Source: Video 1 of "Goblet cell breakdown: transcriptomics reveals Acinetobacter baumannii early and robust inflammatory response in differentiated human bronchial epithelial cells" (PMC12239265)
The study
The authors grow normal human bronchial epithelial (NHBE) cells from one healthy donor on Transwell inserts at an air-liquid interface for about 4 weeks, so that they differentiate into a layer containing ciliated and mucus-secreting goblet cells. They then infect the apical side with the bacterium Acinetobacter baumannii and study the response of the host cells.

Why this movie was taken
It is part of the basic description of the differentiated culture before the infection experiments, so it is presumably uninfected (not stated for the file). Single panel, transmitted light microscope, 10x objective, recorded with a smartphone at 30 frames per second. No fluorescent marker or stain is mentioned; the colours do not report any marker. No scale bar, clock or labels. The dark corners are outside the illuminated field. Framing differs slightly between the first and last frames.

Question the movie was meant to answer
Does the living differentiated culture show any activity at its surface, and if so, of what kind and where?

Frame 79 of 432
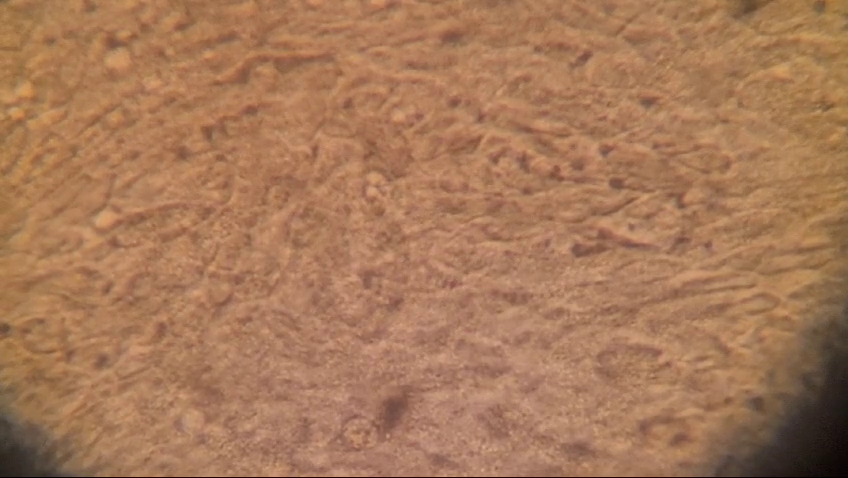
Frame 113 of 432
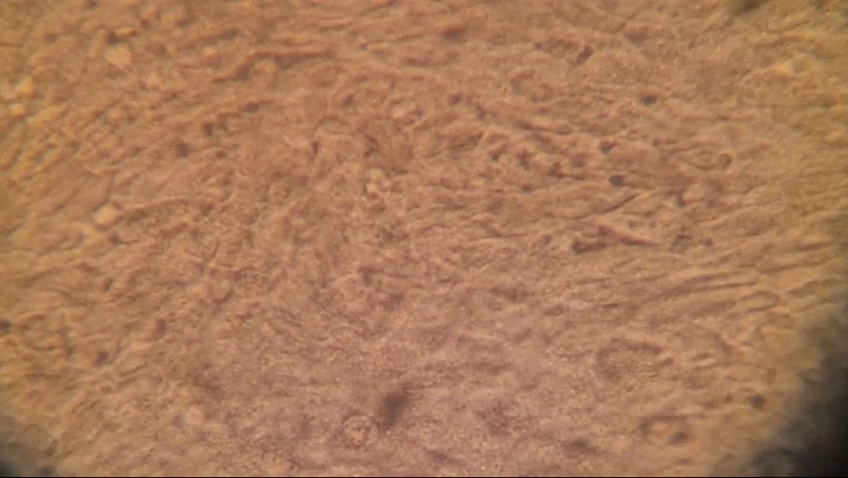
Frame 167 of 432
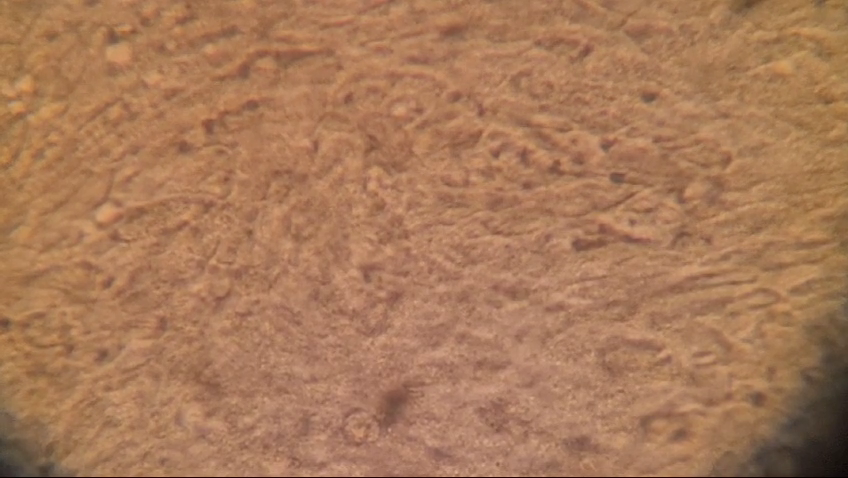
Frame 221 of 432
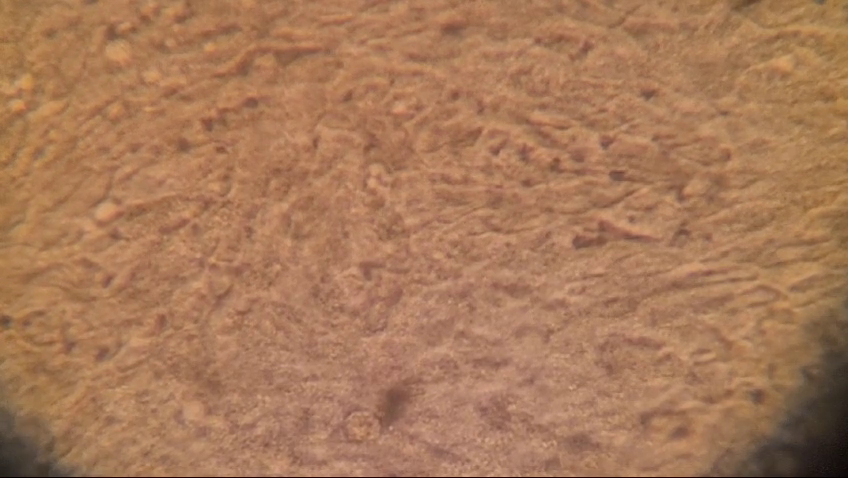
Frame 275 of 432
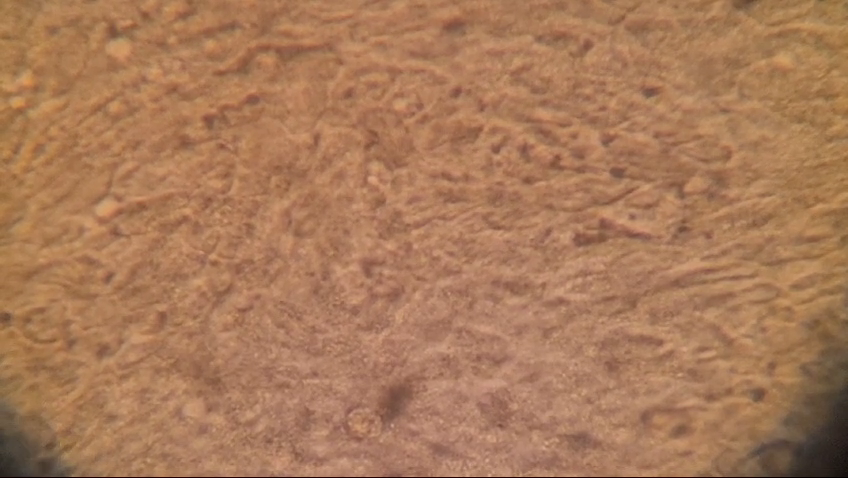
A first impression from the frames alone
Beating and transport are uncoupled in places: active spots under a nearly still film, and a fast film where no tuft is visible. The frame-by-frame notes record local flicker at about 13 per second where the film barely moves, and fast streaming over areas with no visible tuft. If real, visible beating does not predict local clearance. Possible causes, all inferred, are tethered or thick mucus, strokes without a shared direction, remote pulling through a continuous film, or tufts hidden by the moving film. This would matter for infection, because bacteria could stay in still pockets of an otherwise beating surface.

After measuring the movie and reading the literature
Beating shows best where mucus moves least
In one field of an airway culture, visible ciliary flicker sits mostly where the surface film barely moves and is almost absent under the fast streams, a pattern already described in healthy cultures, although this movie cannot show why.

What cannot be tested comes first: this is one field of one culture, the paper has no second movie, and neither mucus depth nor cilia under the film can be seen. The split between visible beating and flow is real here; its cause is inferred.

Cilia drive mucus, so one expects the film to move where beating shows. After removing drift and camera jitter, narrow-band flicker remains at discrete spots, mostly 11.5-14 Hz apparent, with signal-to-noise 4-11 against 1.3-1.9 in controls, unrelated to the jitter. This fits ciliary beating, though 30 frames per second may alias the true rate. The film runs at 0.5 pixels per frame past the pale body and 0.35 in the upper left, but 0.03 over the largest beating patch. The granular body creeps 8 pixels in 14 s while cells beside it stay put.

Of 922 tiles, 87 of 253 slow ones oscillate against 1 of 191 fast ones. The relation is not a rule: 166 slow tiles show no beating, and the correlation is -0.46 on the left but -0.07 on the right.

Does the fast film lack cilia? Several tests went against the easy answer that they are hidden. Synthetic tufts as strong as those seen are found in the stream, compression does not remove them there preferentially, and fixed structure stays sharp in the stream core. So tufts as strong and exposed as those in the still patch are absent from the streams. Weaker, damped or out-of-focus beating remains possible, and the paper's own stain shows cilia nearly everywhere except goblet-cell-sized holes, in another culture. I therefore lower my confidence in uneven mucus or focus over a ciliated surface to about 50%, and give remote pulling about 18%. Poorly shared stroke direction may add to the stillness of the largest patch (axis order 0.64 against 0.88 and 0.95), but only three patches were compared.

The source paper says only that cilia beat coordinately and move mucus; Figs 1, 2, 3, S1 and S2 show no beating or flow. The pattern is in print: healthy nasal cultures have mucus-poor areas with clear beating and little transport beside channels that move and blur it, and bronchial cultures stripped of mucus lose shared direction and large-scale transport. What is left as new is one more, uncalibrated bronchial example. The idea that bacteria persist in still pockets is untested.

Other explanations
(1) Remote pulling of a continuous film over poorly ciliated cells, about 18%. FOR: 0/179 stream tiles and 1/191 fast tiles active, sharp static structure there, injected tufts would be seen. AGAINST: Fig. 1A shows near-continuous ciliation, and nothing visible shows what would pull.
(2) Strokes without shared direction in the still patch, about 15% as the main cause. FOR: axis order 0.64 in A, 0.88 lower right, 0.95 in F, ranking with flow 0.03, 0.11, 0.13. AGAINST: three patches only, axis and not stroke polarity, 30 fps; F is well aligned yet still slow. It does not explain the streams.
(3) Tethered or thick mucus over still patches, about 12%. FOR: granular body creeps 8 px in 14 s. AGAINST: beating is clearest there, and no tether is seen.
(4) Whole flicker from jitter, lamp or codec, under 5%. AGAINST: different frequencies per spot, no coherence with jitter, survives regression. E at 9.9 Hz could be a lamp alias, though local; true beat rate may be aliased (apparent 13 Hz could be 17 Hz).

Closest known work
PMC13672628 (opened; 2026), nearest: healthy nasal ALI cultures have mucus-poor areas with clearest beating and no or very slow transport, beside mucus channels and droplets that move and blur or hide beating. Same: the split, in unwashed cultures. Differs: nasal, reflection imaging, calibrated, 65 cultures of 20 donors. What is left as new: only one bronchial field in transmitted light.
PMC7242329 (opened): bronchial ALI; cilia need not beat along the flow locally; after washing off mucus, directions break into patches of 5-15 cells and large-scale transport stops.
PMC5799192 (opened): bronchial swirls scale with cilia density; in washed cultures beads stay immobile where ciliated cells are lacking, which differs from fast film without visible tufts.
PMC11092836 (opened): clearance depends on coverage and beat alignment; washed samples.
PMC12779159 (abstract only): simulation of cilia density and cluster spacing.

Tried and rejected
Jitter as the source of flicker: rejected, with caution near 14 Hz. Lower sensitivity in the stream: rejected for exposed tufts. Video compression hiding stream tufts: not supported, re-encoding lost them equally in still areas; a re-encode of decoded frames is not the phone's own codec. Opaque film hiding the cells: not supported, static detail stays sharp. First flow estimate biased to zero and replaced; gradient mean speeds in a check biased low and unused. Hidden cilia from stream velocity oscillation: inconclusive. A general inverse rule: not upheld on the right half. No scale bar, so no um/s.

